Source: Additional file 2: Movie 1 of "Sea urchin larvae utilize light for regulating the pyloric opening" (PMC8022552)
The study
The authors keep larvae of the sea urchin Hemicentrotus pulcherrimus in the dark, expose them to light, and ask whether and how the larvae respond, using live observation, fixed and stained larvae, microsurgery, drugs and gene knockdown.

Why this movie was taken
It is part of the first live observations. An untreated larva, kept in the dark overnight, is moved to a bright field and watched under a light microscope (Olympus IX70). The caption says the pylorus, the passage between stomach and intestine, is the part of interest; no label in the frames marks it. It is a single panel of transmitted light with no fluorescent marker, so colours do not report any molecule. The first frame is dark. The printed "x10" means playback at ten times normal speed. No clock or scale bar is printed; frame interval and exact light intensity for this recording are not stated.

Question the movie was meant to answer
Does anything in or around the gut change after the light comes on, and if so what, where and when?

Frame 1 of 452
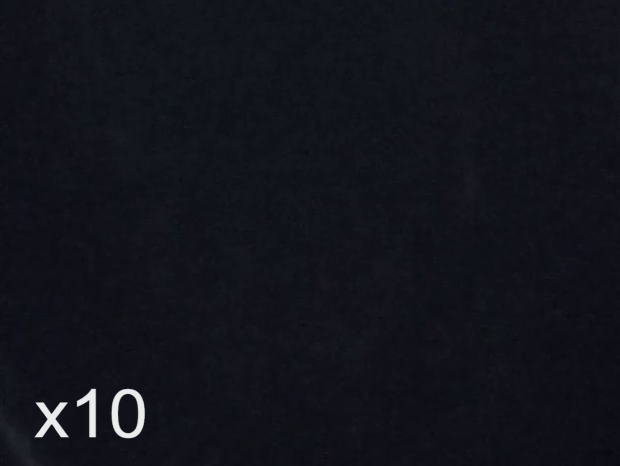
The sea urchin larva is a small, transparent swimmer with a three-part gut. Cilia bring algae to the mouth, the muscular esophagus swallows them, the stomach digests them, and the intestine passes the remains to the anus. Between stomach and intestine lies the pylorus, a ring of contractile gut-wall cells. In other work on sea urchin larvae, this sphincter is usually held shut, which would keep food with the digestive enzymes, and it opens to let contents through. The larva has no eyes, but other studies describe opsin-expressing cells and a simple nervous system that includes serotonergic neurons near the apical end. Light could therefore reach the gut through nerves or diffusible signals, or act on gut cells directly. The experiment asks whether light after a night in darkness changes the gut at all. Handling, swallowing or spontaneous gut movements could also cause changes, and a single larva cannot fully separate these from light.

At this moment the larva is still in the dark, so its gut should be in its dark-adapted state, with the pylorus probably closed. That is an expectation: too little light passes through the tissue to show body wall, stomach or sphincter, so the resting state has to be read from the first illuminated frames.

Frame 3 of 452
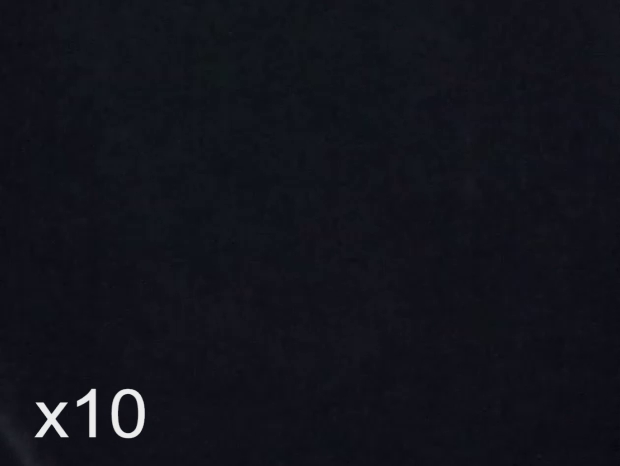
The larva remains in the dark through these frames, so any light-driven pathway should still be unstimulated: its photoreceptor cells are probably inactive and the gut under its overnight, dark-adapted control. No body wall, stomach or pylorus can be made out, and nothing changes beyond flicker, so the frames neither support nor weaken the expectation that the pylorus is closed. They also cannot rule out spontaneous gut movements going on unseen.

This matters for timing. Light has not visibly come on yet, so the clock for any response starts later, and the gut's shape in the very first bright frames will be the nearest available stand-in for its dark state. That substitute is fair only if the gut takes longer to respond than the larva takes to become visible.

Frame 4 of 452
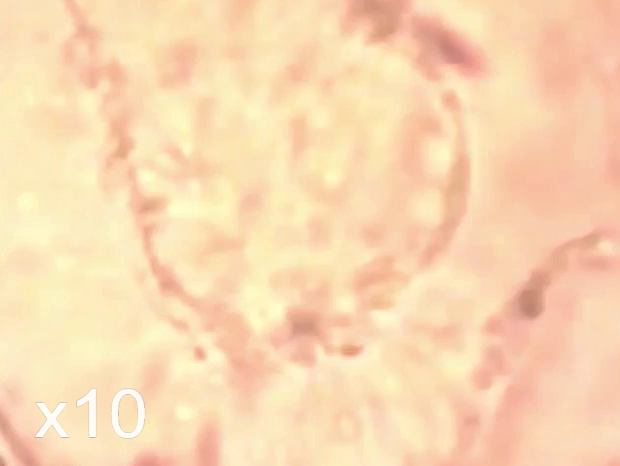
The light is now on, so from here any photoreceptor cells are being stimulated and the response clock starts. The larva goes from dark to fully lit within one frame step, probably a second or less of real time. That is likely too short for sphincter cells to relax much through a nerve or diffusible signal, so this gut shape is a reasonable, though not certain, proxy for the dark state.

The stomach is probably the large rounded sac, bounded by a thin epithelial wall. Its sides converge on a narrow junction with a paler chamber, probably the intestine, making this junction the best candidate for the pylorus. Dense tissue or contents sit there and no clear channel joins the two cavities, which fits a sphincter held shut by contracted ring cells. Glare washes out fine edges, however, so a narrow opening could be missed. No gut movement can be judged yet, because the dark frames offer no shape to compare.

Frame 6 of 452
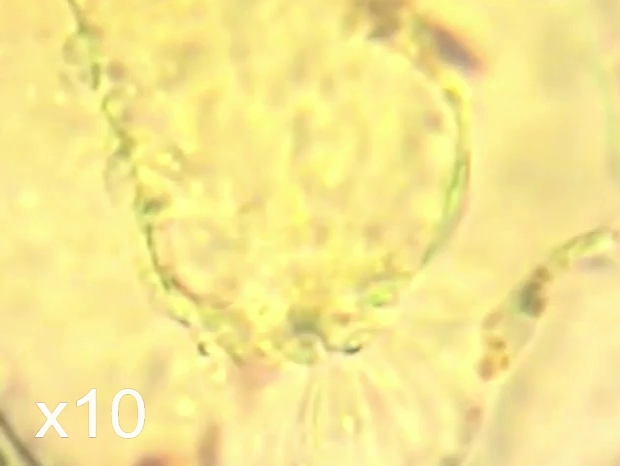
The gut has not visibly responded in the first moments of light. The stomach keeps its outline, and the dense spot at its narrow end stays in place relative to both side walls, so neither sphincter nor stomach muscle has made a detectable movement. The overall tint shift and sharper edges come from the camera adjusting, not from the tissue.

The clearer view strengthens the closed-pylorus reading. The stomach's lower wall runs almost continuously across the junction, with no open channel through it. On the intestinal side, fine streaks fan out from this point. They are probably folds of gut wall gathered by a contracted ring, as in a drawn purse-string, though long cilia on the lining cells could look similar.

If light does act on the sphincter, signalling and relaxation have yet to produce visible movement. This closed shape is now the better baseline, though one focal plane could still miss a narrow gap.

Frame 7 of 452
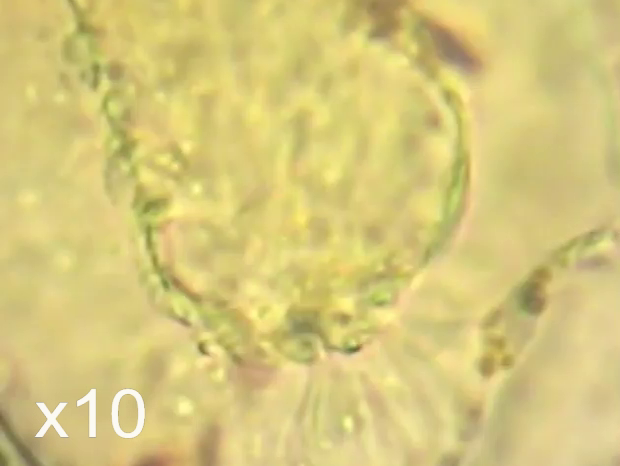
The pylorus still appears closed, and the gut makes no visible movement over this step. The stomach wall, the dense spot at its narrow end and the rounded lumps beside it keep their positions relative to one another. The darker, crisper view is the camera's exposure settling, not tissue thickening or contracting.

The added contrast refines the baseline. At the junction, two rounded pieces of wall meet at a small notch just below the dense spot. They may be cells of the sphincter ring pressed together, with the notch marking where a passage would form, but no gap runs through to the stomach cavity. The fine streaks spread over a wide arc on the intestinal side, which still fits either gathered folds or long cilia.

Any light signal is probably still upstream of movement, in photoreceptors, nerves or the ring cells themselves. This stillness cannot show whether such signalling has begun.

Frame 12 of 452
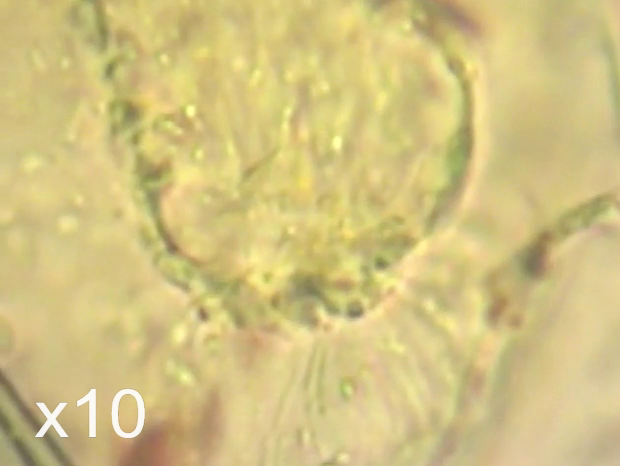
The pylorus still appears closed, and the stomach has made no contraction or bulge that I can separate from refocusing. The stomach, the junction and the neighbouring body structures shift together at the end of the interval, so the larva or the stage has moved, not the gut on its own.

The new focal depth does add evidence. At this level too, rounded pieces of wall, probably sphincter or stomach-lining cells, crowd around the dense spot, and the small notch beneath it does not extend into the stomach cavity. A closed junction at a second depth makes a missed opening less likely.

Fine streaks also show within the stomach now. If they are the same kind of structure as those on the intestinal side, cilia or cell borders become more plausible, and my earlier purse-string folds less certain. Any light signal has yet to become visible movement at the sphincter.

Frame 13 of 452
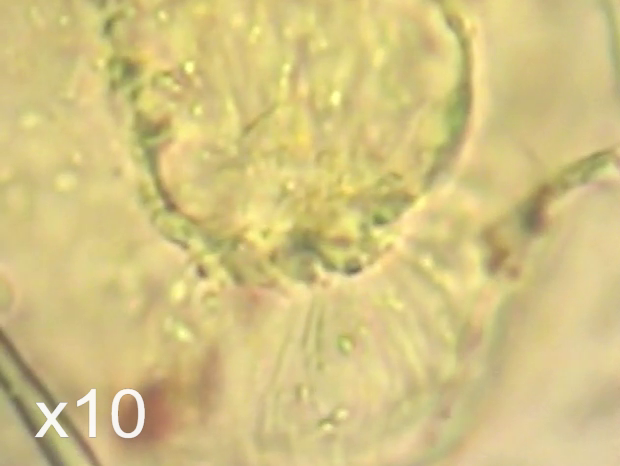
The pylorus still appears closed, and the gut has made no movement of its own. The stomach wall, the lumpy junction cells, the intestine, the pigmented spots in the body wall and the probable skeletal rod have all shifted by about the same amount in the same direction. This is displacement of the whole larva or the stage, not peristalsis, which would deform one part of the gut relative to the rest.

The shift brings more of the probable intestine into view, as a thin-walled, rounded chamber just beyond the junction. Its small granules keep their places relative to the stomach, so nothing is visibly streaming through the sphincter. The streaks also hold their spacing and direction. That favours wall folds or cell borders over actively beating cilia, though one step cannot exclude still cilia.

Any response to light is therefore still hidden in signalling, or has not begun.

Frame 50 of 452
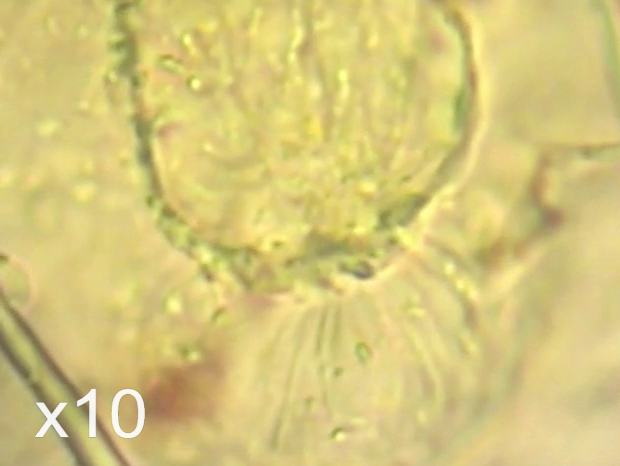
The gut is being tugged rhythmically while the pylorus stays shut. About four times in this interval, the stomach, the junction and the probable intestine jump together toward the intestinal end, by roughly 3% of the stomach's width, and then spring back. The skeletal rod and the pigmented cell barely follow, so this is the gut moving within the body and not the whole larva drifting. The pull probably comes from muscle upstream, such as a swallowing esophagus outside the view, but its source cannot be seen.

The tissue at the pyloric mouth also begins to look different. The dense spot flattens into a broad band across the stomach floor near the end, while the crowded cells and the small dark lump beneath stay close to it. This could be ring cells starting to loosen, but the last frames coincide with a tug, and changes in the stomach wall and body wall show that focus is drifting too. The intestinal streaks stay anchored at the junction, favouring folds or cell borders over beating cilia. No contents visibly pass through, so a light response remains unproven.

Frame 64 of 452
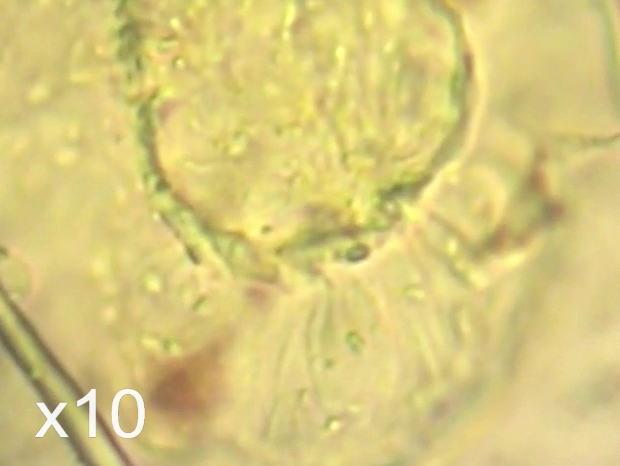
The pylorus still has no open passage, but its mouth keeps changing in a way that fits the very first loosening of the ring. The dark band becomes a thinner, more continuous line between the side walls, and a faint dusky patch of tissue above it begins to separate from that line. The refractile lump beneath continues to creep toward the stomach relative to the intestinal granules. A steady creep in one direction is not what refocusing alone would give, although focus clearly contributes, because the pigmented cell becomes crisper and a rounded body emerges beside the stomach.

The gut is also tugged again toward the intestinal end and recoils, with the lump and the granules moving together each time. These brief tugs reverse within a few frames, whereas the creep persists, so the two are probably separate processes.

Granules in the probable intestine keep their arrangement, so no bulk flow through the sphincter is evident. If light is acting on the ring, its mechanical effect is still slight, and residual contraction probably holds the stomach closed.

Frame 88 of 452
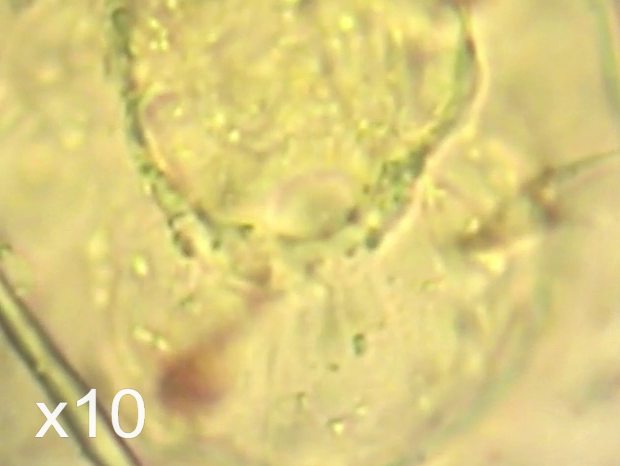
The sphincter region is now reshaping clearly, the most convincing candidate so far for ring-cell relaxation. The dusky edge above the stomach floor draws away from the dark band, and late in the interval the space between them becomes a distinct pale oval while the band thins to a shallow curve. The refractile lump creeps toward the stomach throughout, about twice as far as in the previous interval, while the intestinal granules barely shift on balance. Whole-larva drift would not do this. The folded stomach corner beside the lump also straightens, spreading its granular cells along the wall, as expected if a gathered ring loosens.

The oval may be the widening mouth of the pylorus seen obliquely, but a bulging cell or droplet could look similar. A thin line still spans beneath it and no contents cross, so open passage is unproven. The oval becomes distinct during one of the gut's rhythmic tugs, yet it remains after the gut recoils, so the tug did not merely distort a closed ring. The intestinal streaks blur, so refocusing probably contributes. Delayed movement after light fits signalling followed by relaxation, but also spontaneous gut activity.

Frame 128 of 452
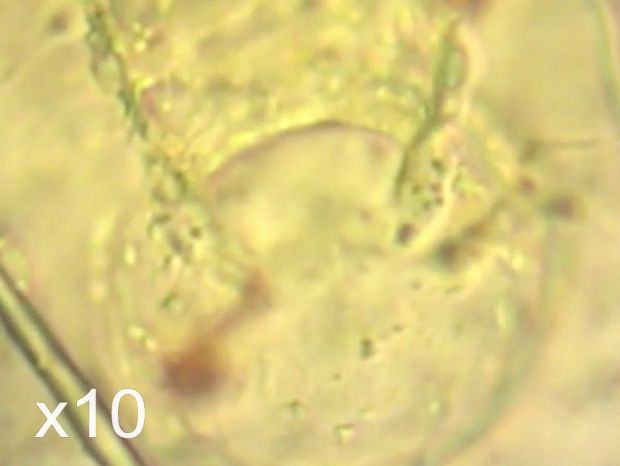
The pylorus is now opening, so the ring cells that held it shut have probably relaxed. The line across the stomach floor breaks up early in the interval. The pale oval above it grows into a broad arch reaching almost from one side wall to the other, quickly at first and then more slowly. The wall tips separate, and the granular cells once packed along the floor on one side swing outward into a steep flank. Intestinal granules and the skeletal rod barely move, so drift or refocusing alone cannot explain this.

The arch is probably the far rim of the opening seen obliquely, which makes my bulging-cell or droplet alternative unlikely. The streaks fade as the ring widens, reviving the gathered-folds reading, though focus may contribute.

No stomach contents visibly cross. Opening after a delay in light fits signalling that relaxes the ring or withdraws its contractile drive, but spontaneous opening remains possible in one larva.

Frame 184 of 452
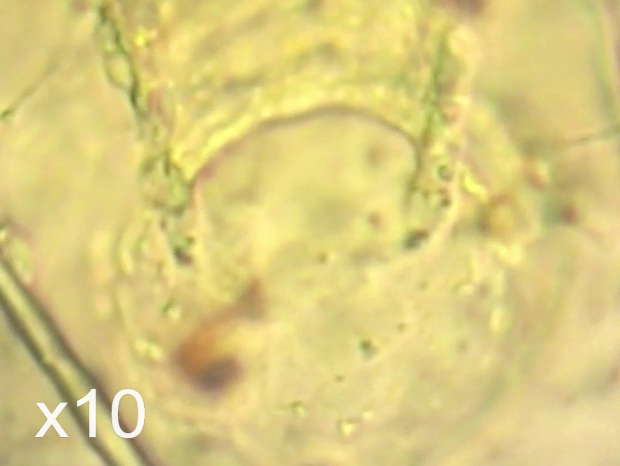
The pylorus widens by about another fifth early in the interval and then largely holds its width, as expected if the ring cells have lost most of their contractile tone and the surrounding wall now limits the spread. The rim moves deeper toward the stomach and becomes a smooth, continuous edge joining both side walls, with the granular cells beside it aligned into steep flanks. This strengthens the view of a true opening into the intestine rather than a focus artefact.

In the last third, after a quiet spell, a strong tug pulls the whole gut toward the intestinal end. The rim travels farther than the flanking lumps, the granules or the spots within the opening, so the arch flattens briefly; it then recovers most of its depth. The skeletal rod and pigmented cell barely move. A pull of this kind, probably from muscle elsewhere along the gut, deforms the gate without closing it, so the ring is slack and not simply propped open.

I see no stomach contents streaming through, even during the tug. The pigmented cells beside the gut also change shape; a link to light is speculative. A sustained opening argues against a brief spontaneous twitch, but one larva cannot prove light caused it.

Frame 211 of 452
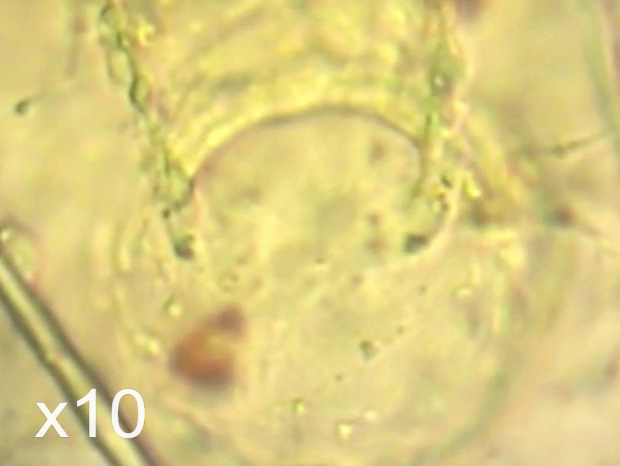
The pylorus stays open at nearly full width, so its ring cells are probably still relaxed, with the stretched wall at or near its mechanical limit. The rim keeps its smooth arch and the small dark lumps on either side of the passage keep their separation. Only the end of the rim on the side away from the skeletal rod creeps slightly outward, as the granular flank there thins. A brief twitch would probably have begun closing by now, so persistence favours a maintained loss of tone. Spots within the opening hardly move, and no bulk emptying is visible.

Most movement is now outside the sphincter. The large pigmented cell steadily draws in its arm and becomes compact, while a bead on a thin process across the stomach moves gutward. These are probably motile mesenchymal cells in the body cavity. The rounded tissue beside the stomach also flattens, perhaps through cell shape change or refocusing. None of this tracks the stable rim, which argues against the gate passively dragging them.

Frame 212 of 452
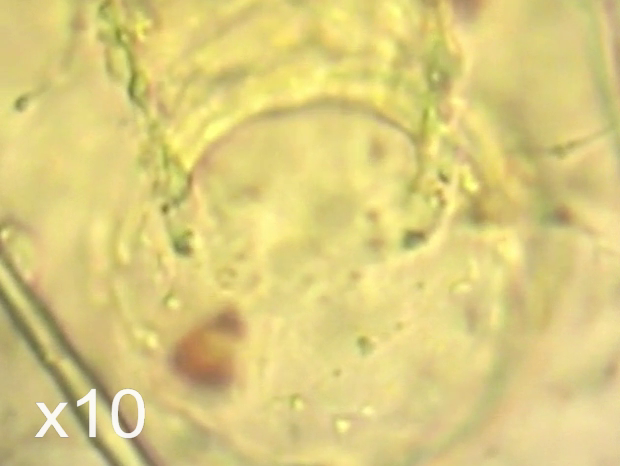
The pylorus stays open, and its ring cells show no sign of regaining tone over this single step. The dark lumps flanking the passage keep their separation, whereas a closing sphincter would draw them together and flatten the arch. The gut does move: the rim, lumps, intestinal granules and the bead on its thin process all shift toward the stomach end, while the droplet on the skeletal rod and the pigmented cell move only about a quarter as far. The larva as a whole has therefore not shifted. This is probably the recoil after one of the gut's brief tugs, because it reverses the direction of the small pull seen at the end of the previous interval. The rim travels a little farther than the lumps, as expected if a slack ring springs back.

Spots within the opening keep their arrangement, so no contents are visibly flowing through. The compact pigmented cell also keeps its shape. The open state survives the recoil, but one step adds little to the question of whether light is what maintains it.

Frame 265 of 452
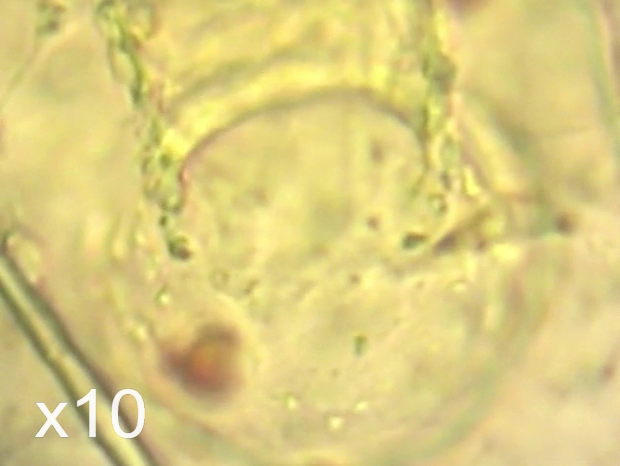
The pylorus remains open and its ring cells are probably still relaxed, with only slow residual yielding of the wall. The rim's crest creeps deeper toward the stomach and its end away from the skeletal rod spreads a little further, while the flanking dark lumps hardly separate. The arch therefore grows slightly and becomes lopsided, so I called the mechanical limit a little early. Cells on the rod-side flank look rounder and more distinct, which may be tissue bunching at the rim's end or a focus effect. Spots within the opening stay put, and no emptying is visible.

Body-cavity cells remain active. Beside the lump away from the rod, a tapered cell process gradually extends to the gut wall, while across the stomach a cell body with a trailing process moves into view. These are probably motile mesenchymal cells. The large pigmented cell rounds up further, then puts out a small point on its other side, so it is remodelling rather than simply contracting. None of this follows the rim's slow creep.

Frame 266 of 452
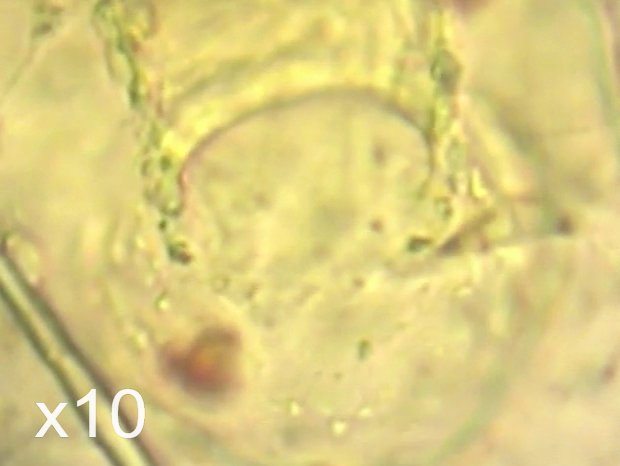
The pylorus stays open, and its ring cells show no sign of regaining tone. The arch keeps its height, and the flanking lumps do not approach each other as they would if the sphincter were closing. What moves is one flank: the gut wall away from the skeletal rod jolts outward, and the lump, the intestinal granules and the body wall on that side go with it by smaller amounts, while the opposite stomach wall, the rod and the pigmented cell move little. A few similar one-sided jolts came just before earlier tugs on the gut. This is therefore probably a quick pull by muscle elsewhere along the gut or body wall, not relaxation of the ring, and it widens the rim only slightly.

The tapered cell process moves with the flank while its outer bead hardly moves, so the process is probably attached to the gut wall there, though one step is weak evidence. No stomach contents visibly cross. The open state persists, but this step cannot show whether light maintains it.

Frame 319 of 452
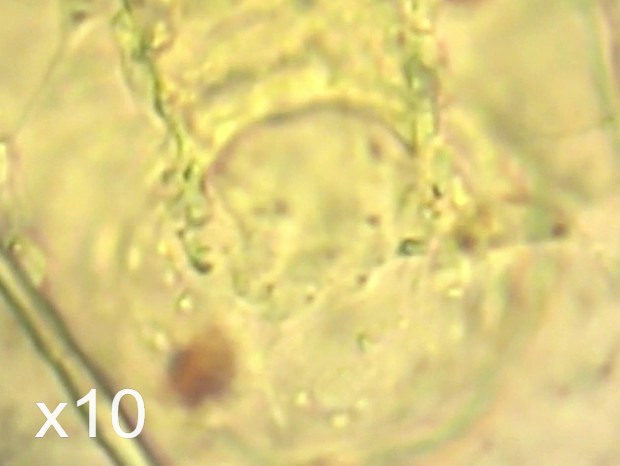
The pylorus has begun to narrow, so its ring cells are probably regaining contractile tone. Both ends of the rim move inward, farther on the rod side, the flanking lumps approach each other and the crest sinks toward the intestine. The narrowing is gradual, then quickens near the end. Opposite walls converge while the rod barely moves, so a gut shift cannot explain it, though refocusing may exaggerate it. The lower stomach walls also draw in and the folds above the rim grow more distinct, suggesting contraction beyond the ring itself.

The passage is still open and I see no contents crossing. Light apparently stays on, so the held relaxation I described now looks transient: the signal may adapt, or the sphincter may be running an open-close cycle, spontaneous or triggered.

Outside the gut, the pigmented cell rounds up, while the tapered process shortens into a granular clump as the neighbouring lump moves away. This weakens my suggestion that it was firmly attached there.

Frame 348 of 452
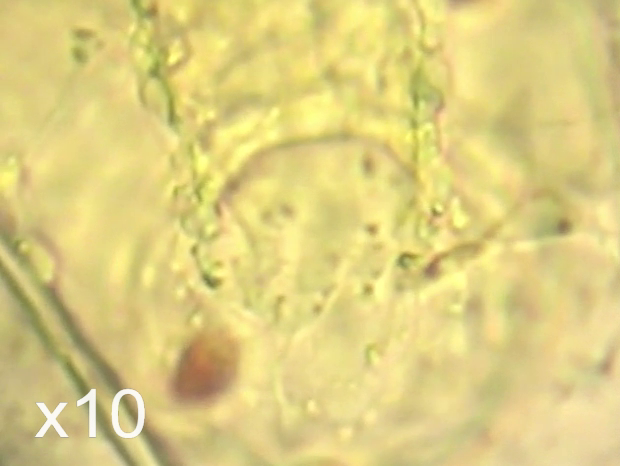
The pylorus keeps narrowing as its ring cells probably regain contractile tone, but the passage is still wide. Tightening is gradual at first. Then, late in the interval, a strong tug carries the gut toward the intestinal end within a few frames. The rim sinks roughly twice as far as the intestinal granules, and about three times as far as the spots within the opening, while the skeletal rod and pigmented cell stay almost still. The arch is left about a seventh lower than at the start, and the flanking lumps are slightly closer, mainly from the rod side. Because the gut has not sprung back by the end, part of this lowering may be the pull and not ring contraction. The stomach folds above the rim change shape with the tug. I see no contents crossing.

Narrowing, apparently still in light, supports a transient opening, through adaptation or an open-close cycle.

In the body cavity, the granular clump stretches out again, its dark end advancing to the lump on the side away from the rod. Its earlier shortening was therefore probably part of reversible crawling or remodelling. Such contact might influence the gut, but nothing here shows that it drives closure.

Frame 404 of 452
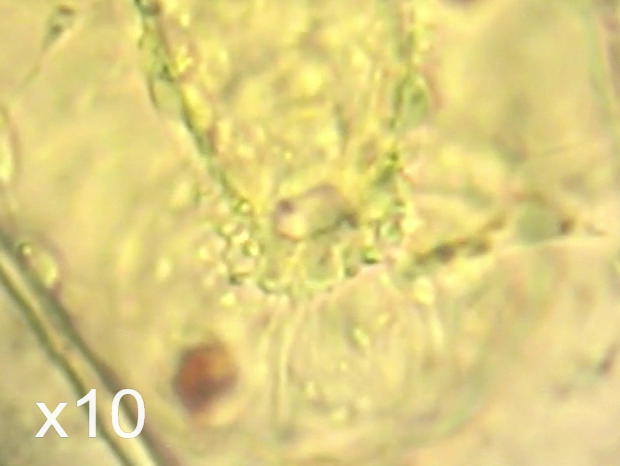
The pylorus now contracts strongly, its ring cells probably pulling the junction in like a drawn purse-string. For over two-thirds of the interval it does the opposite on a small scale: the gut recoils from the earlier tug, the arch regains about a tenth of its height and the flanking lumps separate slightly. A new tug toward the intestine then comes just as the collapse begins, and the passage shrinks within about 16 frames to a small oval less than half as wide. The lumps converge, granular cells crowd into rounded clusters, and the lower stomach tapers to a funnel. The nearly still rod and pigmented cell rule out whole-larva drift. The same change in width took more than twice as many frames during opening, which fits active contraction after slower relaxation. The oval may be a residual passage, so a complete seal is unproven, and I see no contents crossing.

Intestinal streaks sharpen again as the ring narrows, supporting gathered folds. The body-cavity process stays largely in place while the neighbouring lump pulls away, making it unlikely that this cell pulls the gate shut.

Narrowing was therefore not continuous: partial recovery preceded a distinct contraction. Closure apparently under continuing light makes the opening transient, but whether light or a spontaneous cycle started it remains unresolved.

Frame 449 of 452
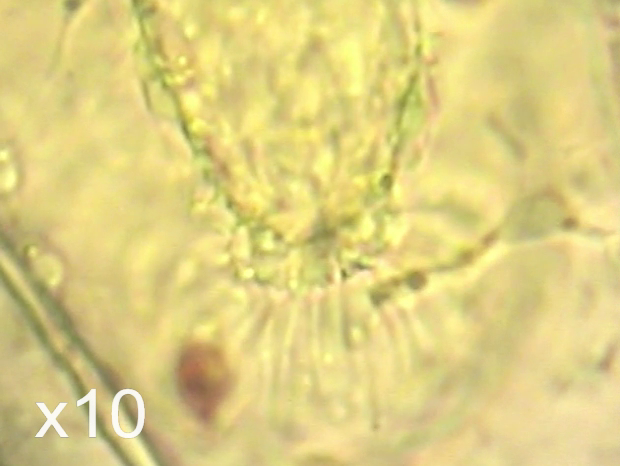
The ring cells finish drawing the pylorus shut, returning the junction to much the same state as when the light came on. The residual oval collapses within roughly the first fifth of the interval into a dark, puckered spot, with stomach-wall folds converging on it. The junction then mostly holds, with slight further tightening, which fits sustained contractile tone. The dense spot in the early frames was therefore probably the closed passage itself rather than contents.

Streaks on the intestinal side become more numerous and form a fan again, strengthening the gathered-folds reading, though cilia and focus still matter. No contents visibly cross.

The body-cavity process keeps extending beneath the junction after the oval has gone, its dark beads advancing along it, so it follows closure rather than driving it. The pigmented cell extends a point, independently of the now-steady sphincter.

The larva has completed one closed-open-closed cycle, apparently under continuous light. In other work on this species, the share of larvae with an open pylorus rose after light and fell again within minutes while the light stayed on (PMC11489725). A light-triggered transient fits that pattern, but this single larva cannot exclude spontaneous cycling.

